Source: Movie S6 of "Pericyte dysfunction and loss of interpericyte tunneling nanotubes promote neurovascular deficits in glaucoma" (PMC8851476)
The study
The authors image capillaries, pericytes (cells wrapped around capillary walls) and interpericyte tunneling nanotubes (IP-TNTs, fine processes connecting pericytes on separate capillaries) in mouse retinas with normal or raised eye pressure.

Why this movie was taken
It records calcium in two pericytes linked by an IP-TNT, in a retinal explant (ex vivo) from an NG2-GCaMP6f mouse. The legend does not state whether the eye had raised pressure. Red is lectin, showing the pericytes and the IP-TNT; green is GCaMP6f, a calcium indicator driven through NG2, brighter when calcium rises. The red lectin view appears first, the green view with a clock in seconds later; the dotted line probably marks the IP-TNT. The legend calls the pericytes proximal (1) and distal (2). Stated temporal resolution is 1 frame per second; playback may differ and the clock may restart. Scale bar 5 µm.

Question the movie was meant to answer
Does the calcium signal change over time in the linked pericytes and the IP-TNT, and if so, where and when?

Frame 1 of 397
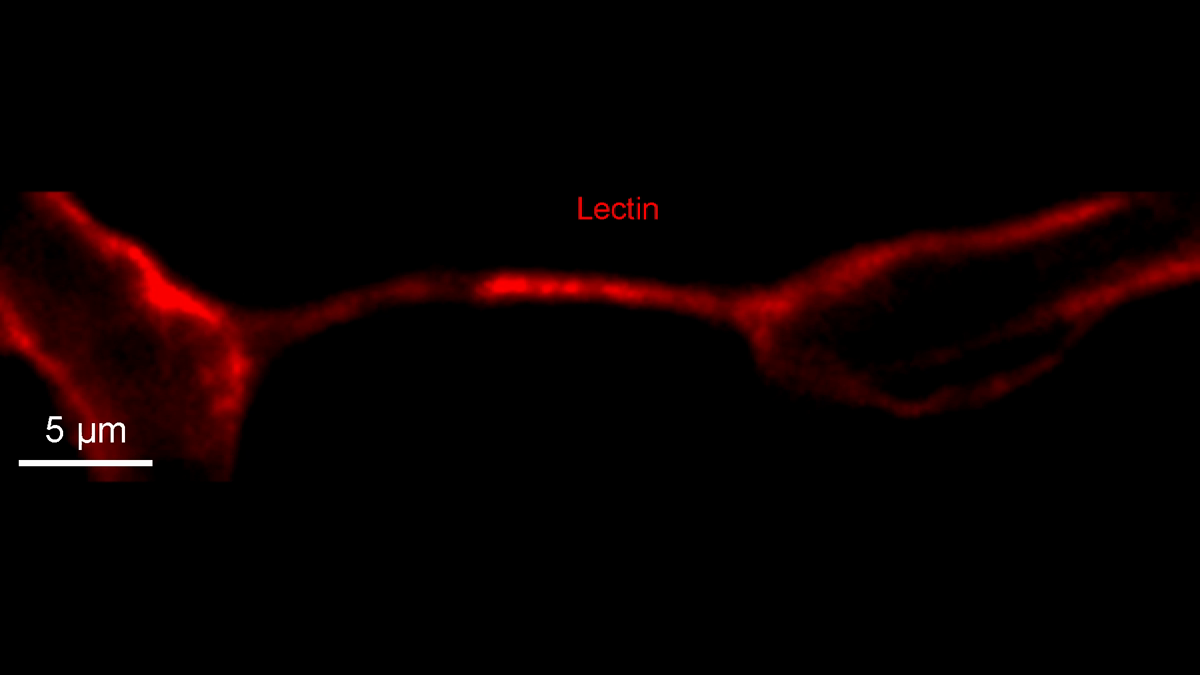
Two retinal pericytes, each sitting on its own capillary, are joined by an IP-TNT that leaves one vessel wall and spans about 18 µm of tissue to reach the other. Lectin, which binds sugars on vascular cell surfaces and basement membrane, outlines both capillaries as paired walls around a dim lumen and follows the bridge without an obvious gap. The bridge is only about a micrometre thick and widens where it meets each wall, as expected if it is continuous with a pericyte there. Its uneven lectin labelling, stronger along the middle, may reflect differences in surface coating or in focus. The thick, strongly labelled patch on one wall is probably part of a pericyte body, though lectin alone cannot separate it from endothelium or basement membrane.

Pericytes are contractile: a rise in cytosolic calcium drives actomyosin and narrows the capillary, while a fall allows it to relax. In earlier work on mouse retina, IP-TNTs carried calcium signals between pericytes and helped coordinate flow between separate capillaries. GCaMP6f will test whether calcium changes in either cell or the bridge, and in what order. For now the frame establishes an apparently intact physical link; calcium, and whether the link is working, cannot yet be read.

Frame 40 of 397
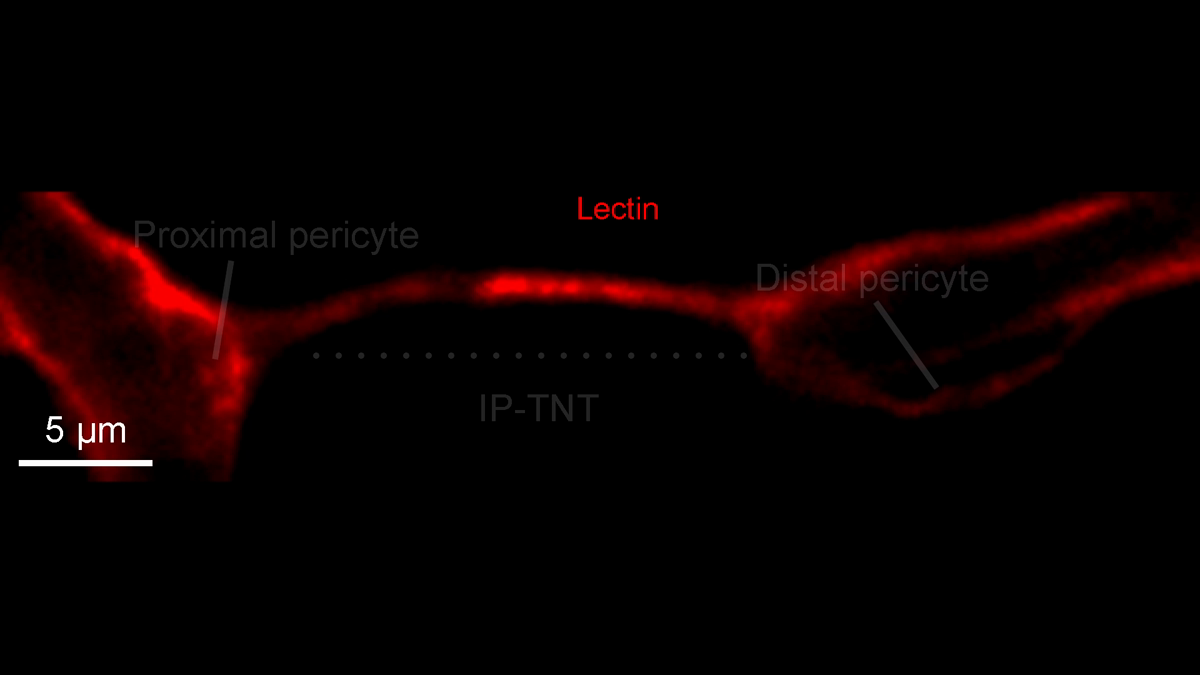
The two capillaries and the bridge did not visibly change: lectin shows the same walls and the same uneven coating along the IP-TNT. This is probably a held still image, so it says nothing about whether the vessels or the bridge are stable over time.

The authors' labels, now fading in, do clarify which cell is where. The distal pericyte is placed on the outer of two lectin lines that split apart along one side of its capillary. The pericyte body probably fills the gap between them, since pericytes lie within the vascular basement membrane and their bodies typically bulge from the wall. The proximal pericyte is placed in the moderately labelled wall beside the bridge's base, so my earlier guess that the thick, strongly labelled patch was pericyte body is not specifically supported. The dotted line runs parallel to the bridge and confirms that this process is the IP-TNT. Calcium still cannot be read.

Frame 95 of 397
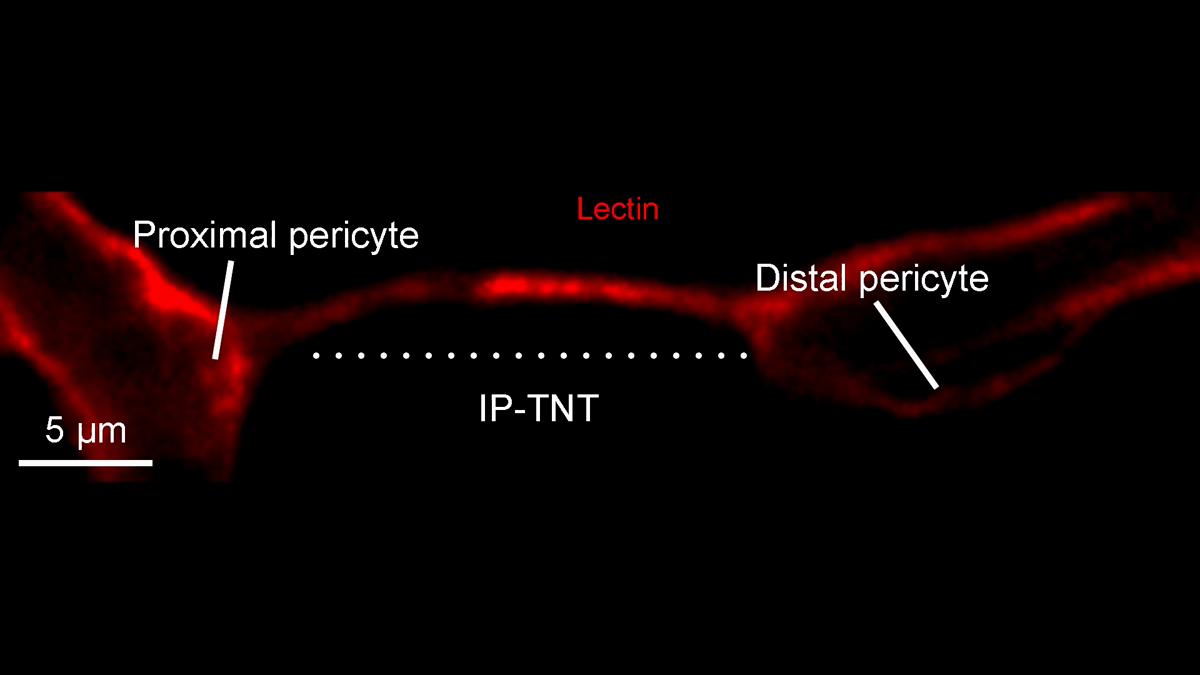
The pericytes, their capillaries and the IP-TNT did not visibly change. Lectin keeps the same pattern down to the fine grain at the bridge's base, where live imaging would normally show some fluctuation, so this still looks like a held image and says nothing about vessel tone or bridge stability.

The authors' names, now fully shown, imply a polarity in the link. In earlier work on mouse retina, an IP-TNT was open to the cytoplasm of its proximal pericyte and closed at its far tip, where it met the distal pericyte through gap junctions. If this one is built the same way, calcium or its messengers could diffuse freely from the proximal cell into the bridge but would have to cross junctions to enter the distal cell. The bridge does flare smoothly into the proximal wall, which fits, but lectin cannot show whether cytoplasm is continuous or junctions are present. Calcium remains unread.

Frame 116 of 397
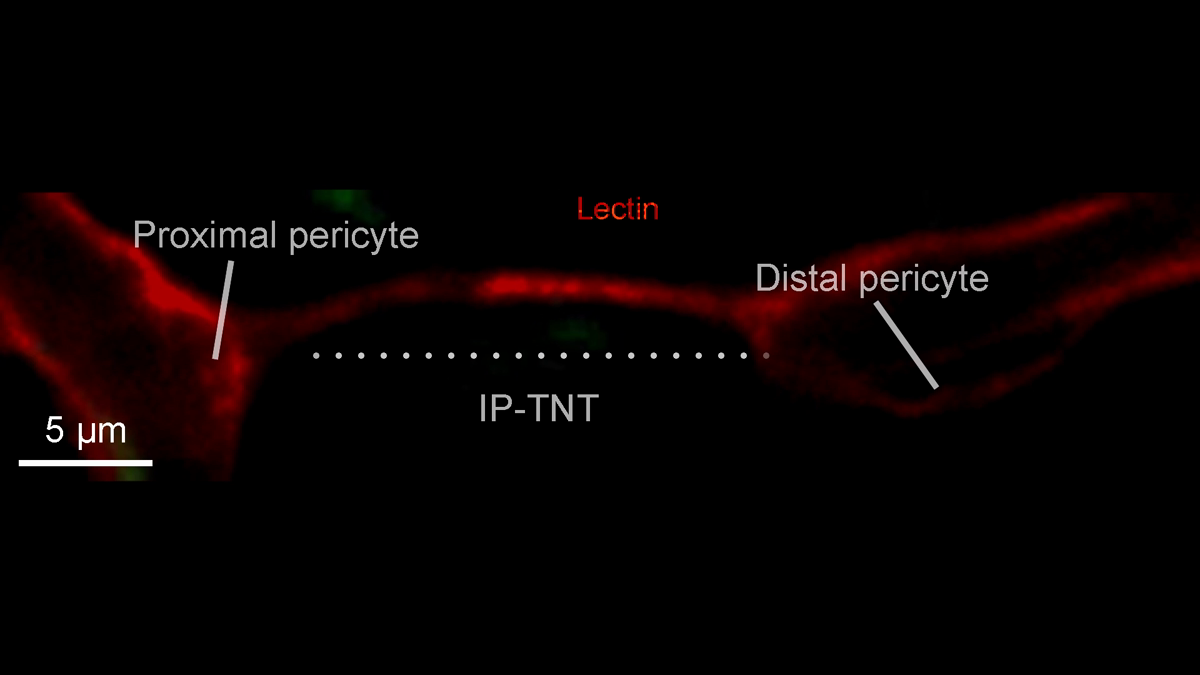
The pericytes and the IP-TNT show no biological change here. Lectin dims evenly along both capillaries and the bridge as the view cross-fades to GCaMP6f, so the dimming is not loss of label or movement out of focus.

The first GCaMP6f signal is a few faint patches: one in the tissue about 4 µm to the side of the bridge's proximal third, one just beside mid-bridge, and one at the edge of the proximal capillary, well away from the labelled pericyte. Their brightening follows the fade and cannot be read as rising calcium. Two of them lie off the lectin-marked structures, so they may be out-of-focus NG2-expressing processes, autofluorescence or background.

Neither labelled pericyte nor the bridge yet stands out in GCaMP6f. That would fit low resting calcium, since this indicator is dim when unbound, but with the view only partly faded in, a weak signal could still be hidden.

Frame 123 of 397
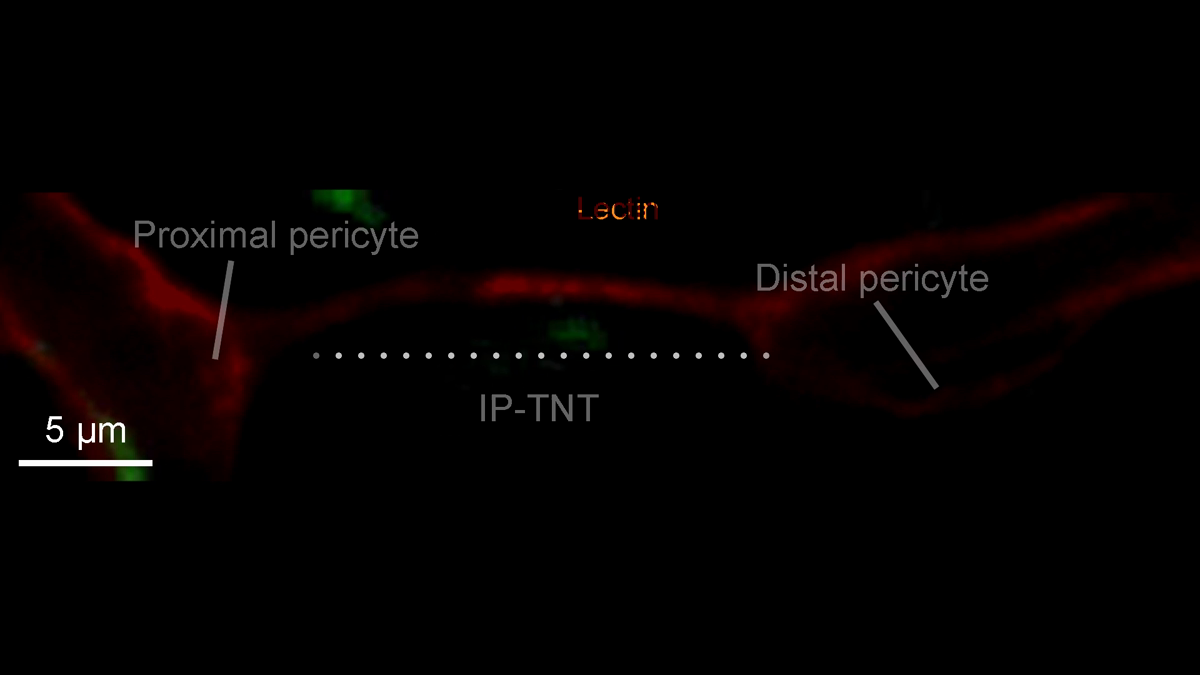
Neither labelled pericyte nor the IP-TNT shows a calcium change yet. Lectin keeps dimming in step everywhere while the GCaMP6f view fades in, so no brightening here can be read as a calcium rise.

The GCaMP6f signal now stands out better, in the same places. The patch on the proximal capillary's far wall overlaps lectin, and a fainter speck appears further along that wall, so both could belong to a pericyte process running along the vessel. The mid-bridge patch lies between 1 and 2 µm to the side of the IP-TNT, probably too far to be inside it. The authors redraw their dotted line about 0.8 µm nearer the distal cell for the GCaMP6f view, a hint that the two views are not exactly aligned, so placements finer than a micrometre or two are uncertain.

With more of the fade complete, the absence of signal in the bridge and at both labelled cells fits low resting calcium slightly better, but weak expression or a different focal plane would look the same.

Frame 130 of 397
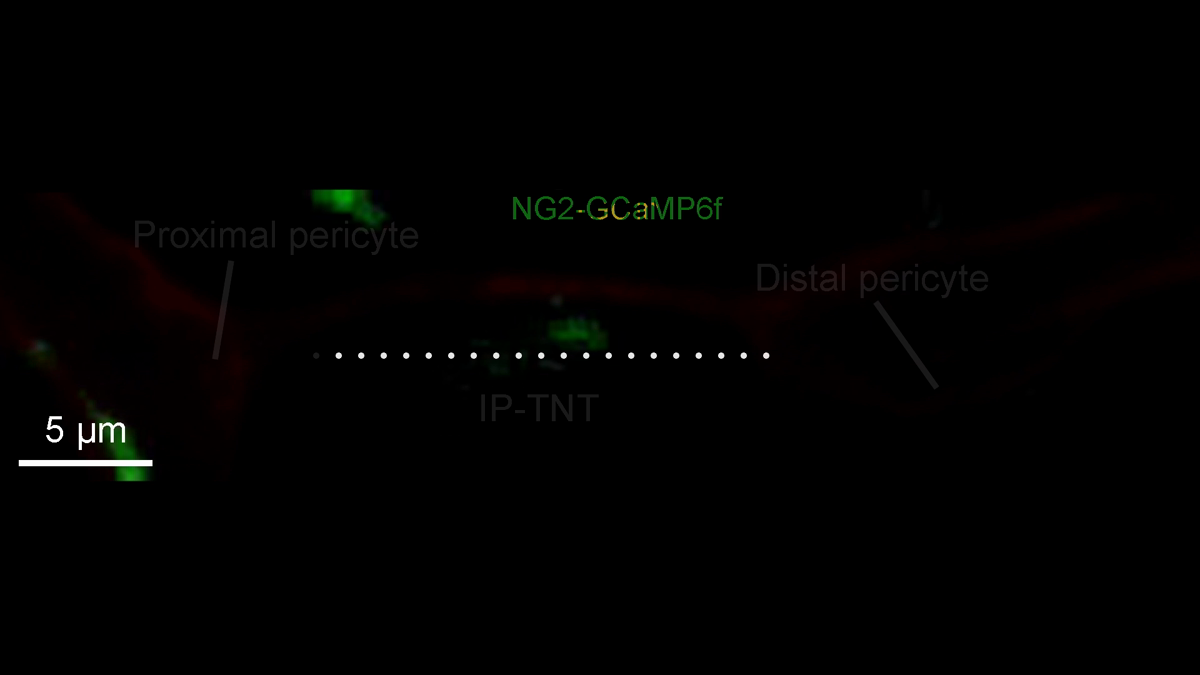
Neither labelled pericyte nor the IP-TNT shows a calcium change, and with the fade to GCaMP6f nearly complete, fading is a weaker excuse for their darkness. Low resting calcium remains the simplest explanation, though weak expression or a different focal plane still fits. The GCaMP6f background is almost pure black, so weak signals may also fall below the display's cut-off.

The existing GCaMP6f patches brighten together and keep their shapes, which is the fade rather than calcium rising. On the proximal capillary's far wall, the patch now reads as a streak at least 3 µm long following the vessel edge and cut off by the edge of the field, with the separate speck further along. This strengthens the idea of an NG2-expressing pericyte process there, possibly with higher calcium or simply more indicator; whether it belongs to the labelled proximal cell is unknown.

The mid-bridge patch lies between the IP-TNT and the dotted line, which runs 2 to 2.5 µm to the bridge's side, so signal near the dots is not necessarily inside the bridge. A very faint speck lies within about half a micrometre of the bridge's midline, close enough to be inside it. It may mark a spot of slightly raised resting calcium at mid-bridge, but it is too weak to be sure.

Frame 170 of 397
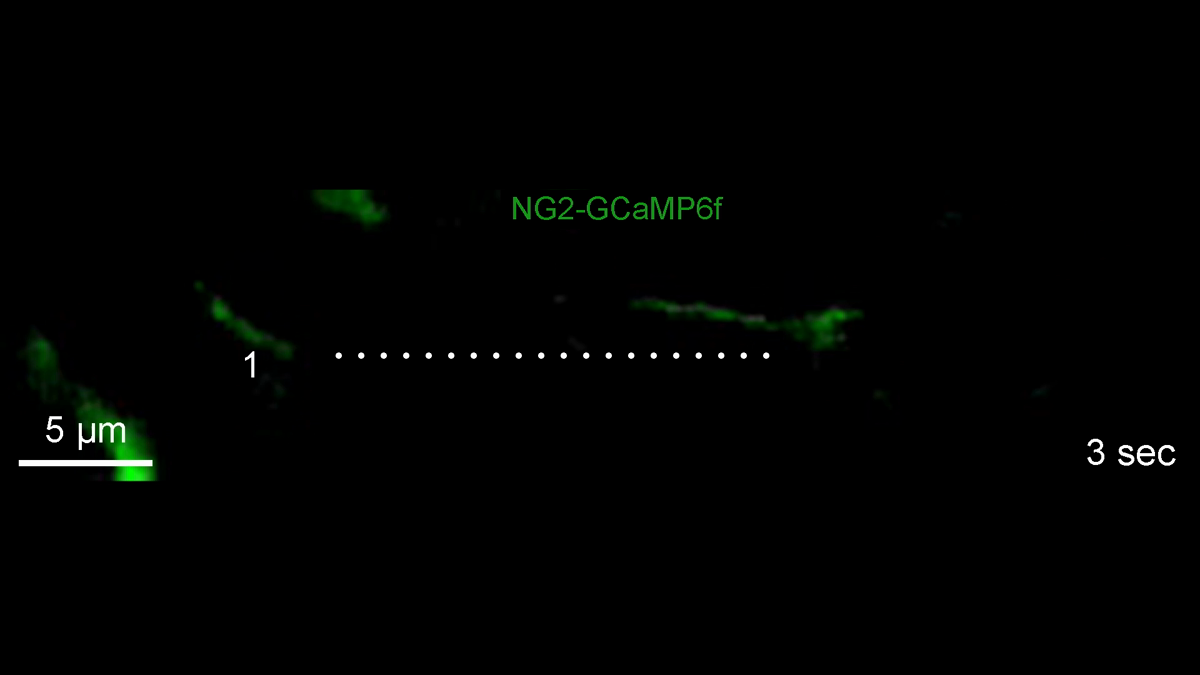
The proximal pericyte fires a calcium transient, and the far part of the IP-TNT follows. After a dark baseline, GCaMP6f brightens abruptly at about 1 s along the wall at the bridge's base, stays up at 2 s, and by 3 s has almost gone from one arm and fallen to about half its peak in the other. By then the last 5 to 6 µm of the bridge and its flared distal end have lit up; the labelled distal pericyte is still essentially dark. So the earlier darkness of the proximal cell reflected low calcium, not missing indicator. GCaMP6f matches lectin best if the two views are offset by about 2 µm; one active arm then lies along the thick, strongly labelled patch, supporting it as part of this pericyte.

The far-wall streak on the same capillary rises with the proximal cell, roughly tripling from 0 to 2 s, so it is probably a process of that cell or of a coupled neighbour. The order suggests a signal travelling outward, probably calcium or IP3 triggering store release along the way. However, the bridge's proximal half never visibly lights: the wave may have passed between samples, been too weak or out of focus, or the far end may have fired separately. Meanwhile the patch beside mid-bridge disappears at 2 s. A focus shift could contribute, but the patch beside the bridge's proximal third persists.

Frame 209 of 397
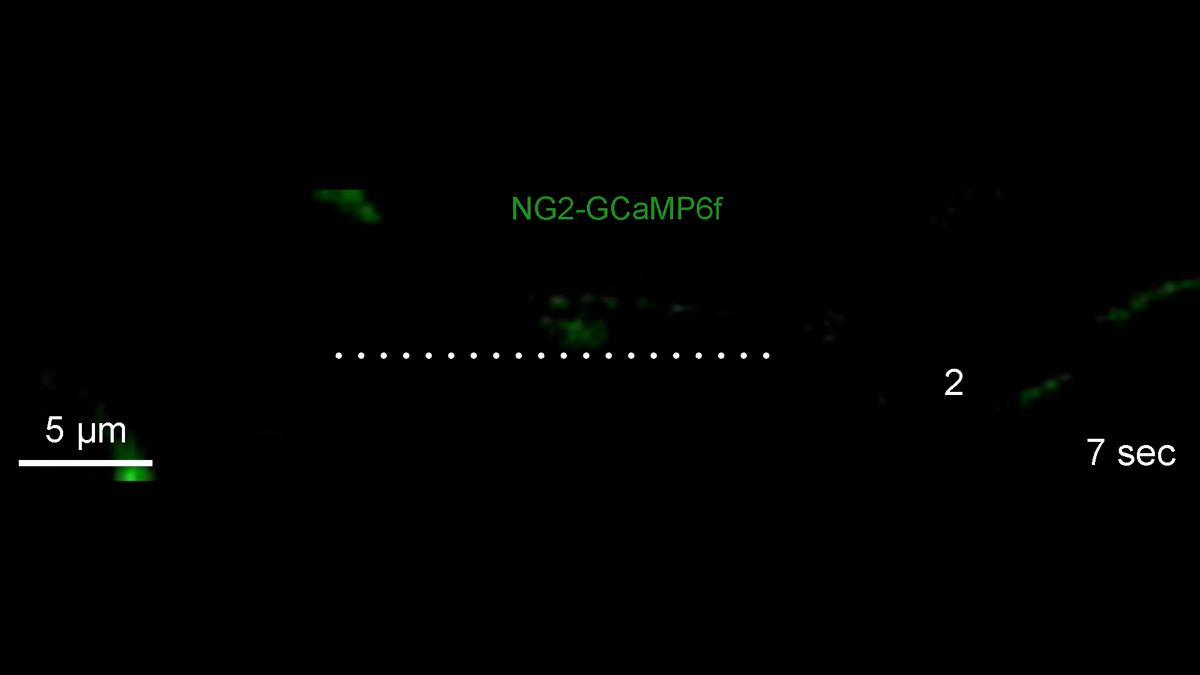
The calcium signal has reached the distal pericyte as the proximal one recovers. One proximal arm keeps about a quarter of its peak GCaMP6f through 4 and 5 s, so that cell's transient has a weak tail before it goes nearly dark at 6 s. The far-wall streak falls more gradually over the same seconds. The distal cell shows a faint spot at 4 s, lights clearly at 5 s and peaks at 6 s; by 7 s a second stretch about 5 µm further along its capillary, first seen as a spot at 5 s, lights strongly. The bridge's flared end is brightest at 5 s, just as the distal cell rises, which fits a hand-over at that contact.

If this is one signal, it covered about 28 µm in 4 s, probably too fast for buffered calcium diffusing alone and more consistent with store release or mobile IP3. The bridge complicates a simple outward wave: its lit stretch extends back to mid-bridge at 4 s, then fades at the distal end before the middle, so the far end may have fired locally. The proximal third shows only a few barely detectable specks at 5 s, after the distal half.

A cluster of spots also flashes at 5 s beside the bridge's proximal half, and the mid-bridge patch returns by 7 s. Both lie off the IP-TNT and are probably in separate processes. The patch beside the proximal third has dimmed by 7 s, so a slow focus shift or bleaching cannot be excluded, though neither easily explains the rises.

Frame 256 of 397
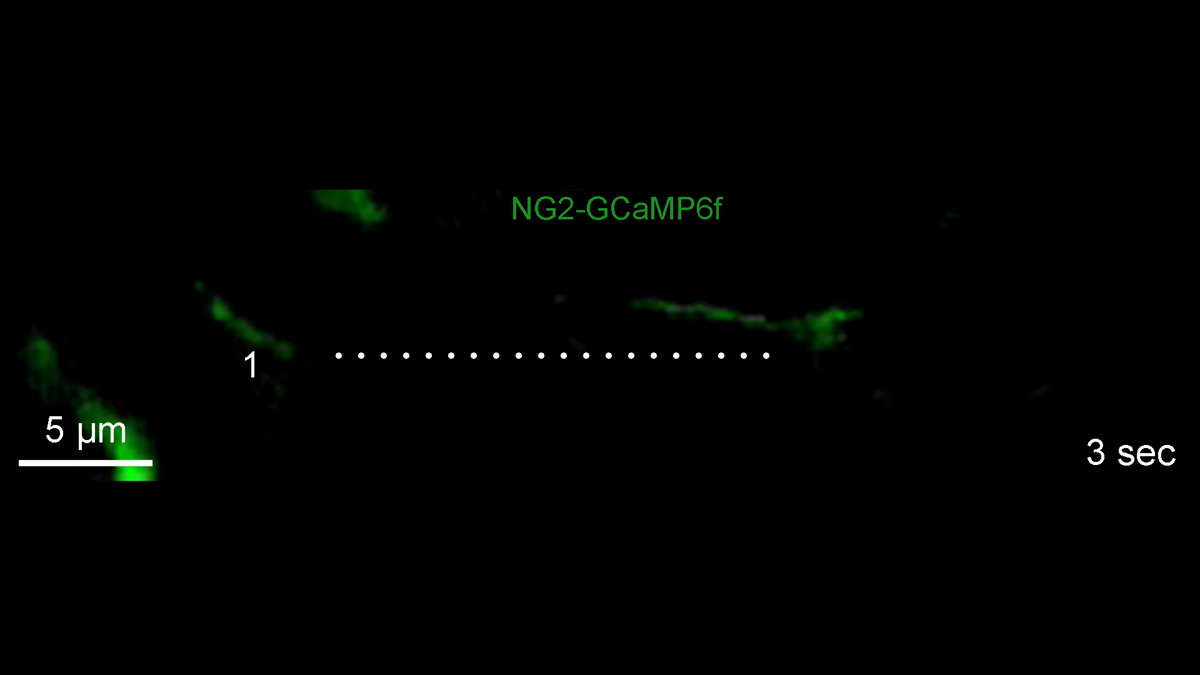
The linked pericytes finish one calcium episode here, and what looks like a second firing is the same recording replayed. At 8 s the proximal cell is dark and the distal cell's stretches have nearly faded, so its bright phase lasted about 3 s, probably ending as pumps return calcium to stores and out of the cell. The clock then restarts, and the proximal arms, far bridge and flare light at the same seconds in the same shapes. This adds no evidence that the sequence is repeatable.

The replay does sharpen the order. At 2 s the proximal arms are lit while the bridge is dark; by 3 s its far part lights as the proximal arms fade. The two arms do not move together: the one running along the wall away from the strongly labelled patch peaks at 1 s, the other at 2 s. The far-wall streak also peaks at 2 s, from about a third of that level at 0 s, so it starts with some signal but rises with the proximal cell rather than clearly ahead of it. The labelled cell may still not be the origin, since one-second sampling cannot rank them and much of the capillary lies outside the field.

At 8 s, faint signal along the dots and a bright new patch outside the distal capillary lie off the IP-TNT, so they cannot be assigned to this pair.

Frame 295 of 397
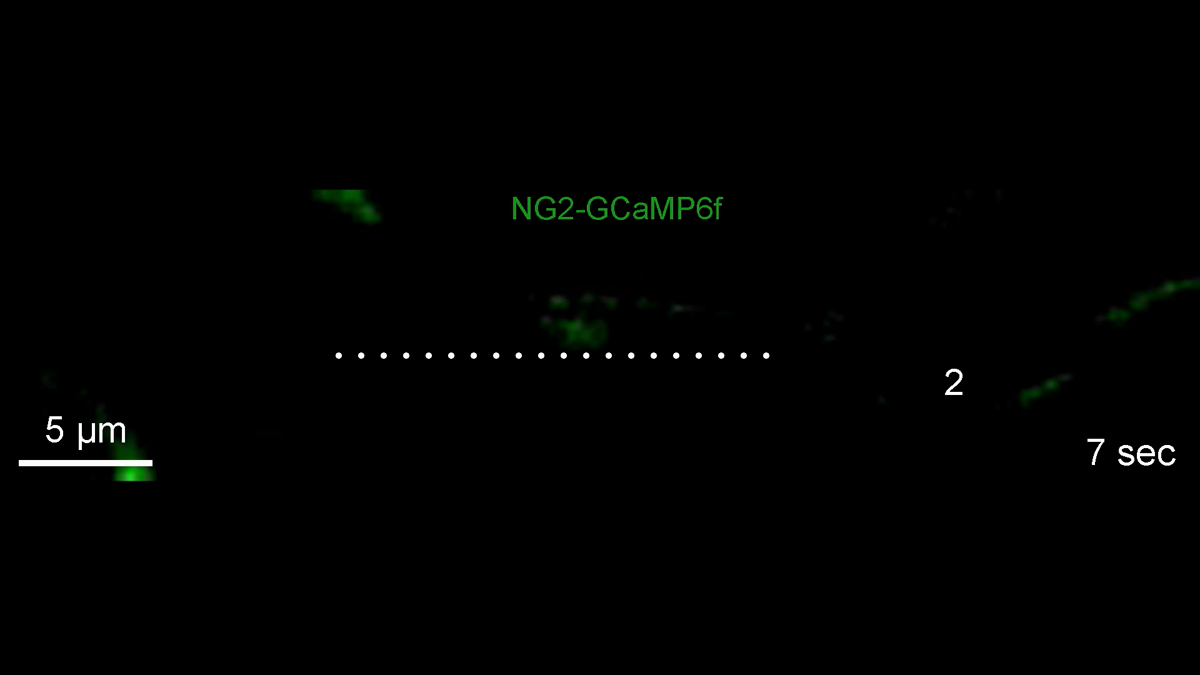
The linked pair runs the second half of its episode again, and because this is the replay it refines timing rather than showing a second event. The distal pericyte's first convincing sign is a faint spot on its stretch at 4 s, before the clear rise at 5 s and peak at 6 s; the speck there at 3 s is no brighter than one at the same place at 1 s. At 5 s the cells overlap only weakly: one proximal arm holds about a quarter of its peak and goes dark by 6 s, while the other had already fallen to a tenth by 3 s.

Inside the IP-TNT, signal runs against a simple outward wave. The distal part lights first, the lit length extends back to mid-bridge by 4 s, the flared end peaks at 5 s, and by 7 s mainly mid-bridge beads remain. Local store release near the far contact could explain this, though focus or uneven indicator could too.

In the distal cell, activity shifts about 5 µm along its capillary by 7 s, probably spreading through its process. The far-wall streak declines gradually, reaching about a third of its peak at 6 s when the proximal arms are dark, so it recovers more slowly than they do even though it rose with them.

